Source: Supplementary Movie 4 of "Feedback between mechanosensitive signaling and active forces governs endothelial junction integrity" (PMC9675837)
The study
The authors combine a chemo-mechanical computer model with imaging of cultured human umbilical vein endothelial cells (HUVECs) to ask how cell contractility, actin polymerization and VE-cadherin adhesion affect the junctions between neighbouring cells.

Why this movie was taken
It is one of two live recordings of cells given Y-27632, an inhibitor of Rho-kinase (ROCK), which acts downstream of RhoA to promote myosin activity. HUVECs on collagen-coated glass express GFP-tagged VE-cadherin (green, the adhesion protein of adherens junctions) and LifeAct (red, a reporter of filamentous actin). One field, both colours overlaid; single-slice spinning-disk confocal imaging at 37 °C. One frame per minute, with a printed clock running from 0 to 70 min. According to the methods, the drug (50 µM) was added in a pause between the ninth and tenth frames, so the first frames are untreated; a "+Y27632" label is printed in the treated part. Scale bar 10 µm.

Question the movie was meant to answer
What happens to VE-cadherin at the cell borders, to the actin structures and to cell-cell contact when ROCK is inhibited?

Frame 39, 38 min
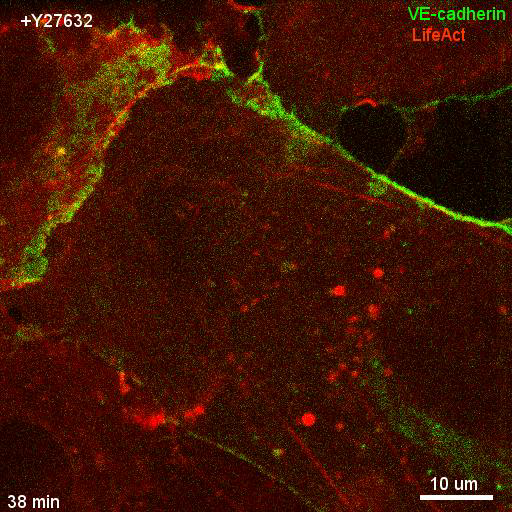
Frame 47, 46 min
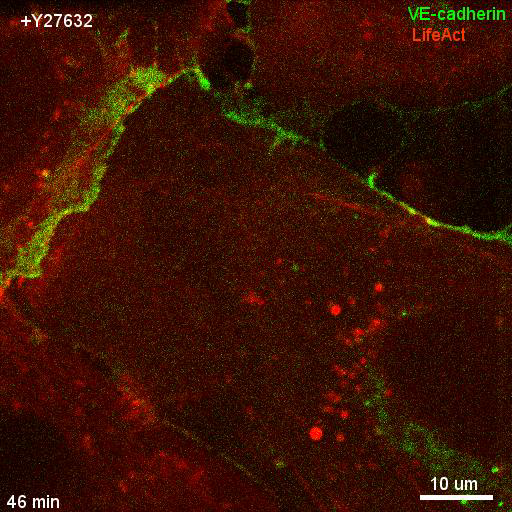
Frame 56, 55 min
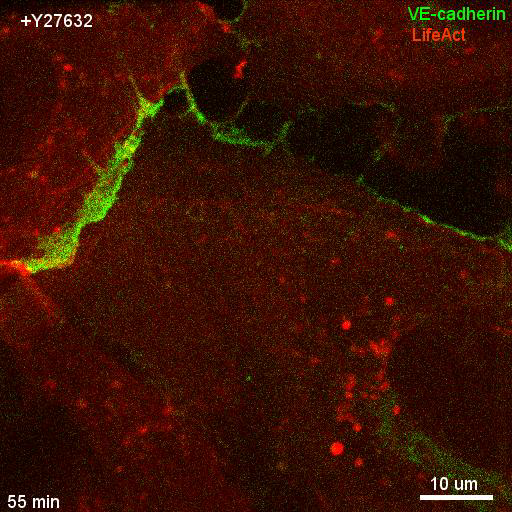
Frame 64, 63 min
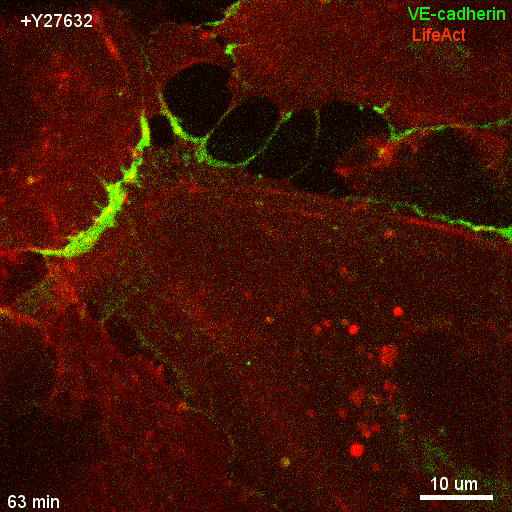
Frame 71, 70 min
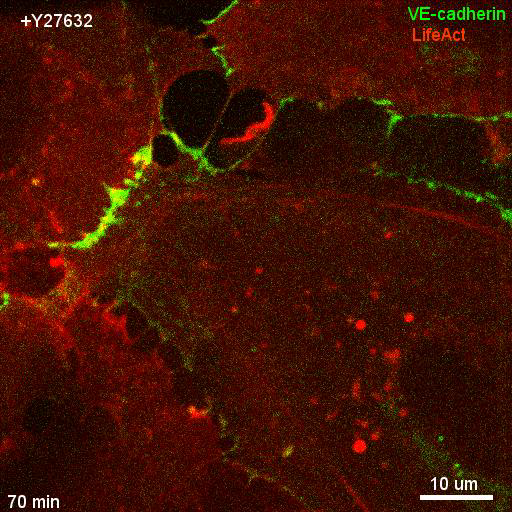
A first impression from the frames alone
Contractile-looking architecture partly returns after about 45 min in continued Y-27632. Seen: early in the drug the left VE-cadherin teeth flatten and most fibres disappear. Late in the movie several opposite signs appear close together in time. The left contact becomes narrow and jagged with short spikes. LifeAct forms a bundle parallel to the central cell's upper edge from about 58 min. That edge becomes scalloped between straight, thin cadherin strands. A LifeAct-rich bundle runs out of the left three-cell corner. Established: ROCK is not the only kinase that supports myosin light chain phosphorylation. Inference: the cells may be adapting, with another kinase or passive line tension taking over, or the drug may be losing effect. The notes treat these as separate local events; their rough synchrony across borders is the new point. A focus shift near 63 min sharpens the view, but the parallel bundle and the narrowing begin before it.

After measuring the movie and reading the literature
Junction narrows under ROCK inhibitor; fibres barely return
In one treated field, a broad contact between blood-vessel cells narrows to a brighter, slightly jagged band late in treatment with a drug that blocks the contraction-promoting kinase ROCK, but the cell's central fibres mostly do not come back, so the images do not show a general recovery from the drug.

What the claim needs but lacks comes first. No myosin phosphorylation, traction or z-stack data exist, lamellipodia at the left contact were not tracked, and the Y-27632 movies come from one experiment. Cause is therefore untested.

The first reader saw several contractile-looking features return together late in ROCK inhibition. One is well supported. In the one left contact, a broad sheet of VE-cadherin narrows from 4.4 to 3.0 um between frames 50 and 62 while its mean intensity nearly doubles. The signal is concentrated up to frame 59 and declines afterwards, and the contact shortens as well. Spikes rise modestly before the focus step and are sensitive to blur.

The actin evidence is mixed. An old bundle under the upper edge survives to about frame 56. Faint lines then rise in the left and right edge windows before frame 64, while the middle window does not recover. The right window may include the cell edge. At frame 64 a focus step sharpens both colours and edge ridge length jumps with it. Central fibres are nearly absent at frames 57-63; after the step they match the level of frames 31-45, well below untreated. Pockets between cadherin strands were already there by frames 34-38. A coordinated return is not shown.

Comparison movies suggest a plainer account. In the second Y-27632 movie one plaque shrinks and brightens at frames 43-51, spreads, and does so again at frames 61-71, although its maximum width barely changes the second time. Bulk fibres stay absent by eye; one faint line appears at the end. In an untreated movie one plaque condenses within 15 min into a fringed contact, then pockets open between strands and protrusions enter them. That cell has many actin bundles, so the force may differ. Lamellipodia that leave plaques which cluster into junctions are described in PMC7815704.

I infer, at about 55%, that the left contact shows one turn of this process. Partial recovery of contractility remains possible at about 20%. Against it, central fibres do not return before the focus step, and the source's Fig. 5f shows Y-27632 actin falling to about zero. Fig. 5e already shows rounded gaps under the drug. Fig. S8d was known only from its legend.

What remains is modest: in 2 of 2 treated fields, one plaque each, VE-cadherin plaques shrink and brighten while central fibres are largely gone. Phospho-MLC at 20 and 60 min with z-stacks, and blebbistatin added to Y-27632, would test whether residual myosin drives it.

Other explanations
1. Partial recovery of contractility (MRCK, MLCK or falling drug effect), about 20%. For: narrowing, small spike rise and faint left and right edge lines before frame 64; a peripheral, MLCK-linked fibre class exists in another cell type (PMC4559901); one faint line at the end of Movie 5; the noisy fibre counter in Movie 5 is 15-27 um at frames 65-71 against 5-18 at frames 51-58. Against: central fibres stay at 0.003-0.018 at frames 57-63; middle edge window does not recover; no bulk return in Movie 5; Fig. 5f Y-27632 actin goes to about zero. Deciding tests, phospho-MLC and traction, cannot be run here.
2. Mainly focus or sampling artefact, about 15%. For: step at frame 64, ridge length jumps there, blur removes spikes, single slice. Against: narrowing is smooth from frame 52 and crosses the step without a jump. A slow focus drift before frame 64 is not excluded.
3. Passive stretching or movement of cells, about 10%. For: concave pockets and straight strands need no myosin; the contact shifts and the cells part on the upper right. Against: the contact shortens and brightens to frame 59, not expected from stretch alone. These can coexist.

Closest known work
PMC7815704 (opened at search passages) is nearest: review of junction-associated intermittent lamellipodia. Same: lamellipodia overlap a neighbour, a VE-cadherin plaque forms, the lamellipodium retracts and plaque molecules cluster into the junction. Differs: no ROCK inhibitor in the passages read. Left as new: only that such plaques shrink and brighten in the 2 Y-27632 fields while central fibres remain largely absent.
PMC9675837 (source, opened): gap, protrusion and recovery cycle in untreated HUVECs, gaps in Y-27632; late plaque condensation in the drug not described in the passages read.
PMC4559901 (opened at passages): central fibres linked to ROCK, peripheral to MLCK; no time course of recovery in continued Y-27632.
PMC6119192, PMC5738342 (abstract openings only): related lamellipodia; no ROCK inhibitor mentioned there.
Searches for recovery during continued Y-27632 found no direct match; the search covers titles and abstracts only.

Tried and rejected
Straight-fibre counter: varies several-fold between neighbouring frames and inconsistent under blur. In the main movie it shows no late return (10-56 um at frames 64-71 against 83-134 at frames 1-9); in Movie 5 it shows a slight late rise, reported under rival 1. Vesicle width as focus gauge: flat, did not register the step. Lower-right fibre box: contaminated by vesicles. Right edge window after frame 63: edge line misplaced, invalid. Left-contact areas before about frame 38 unstable. Movie 5 central fibres: judged by eye only apart from that counter.

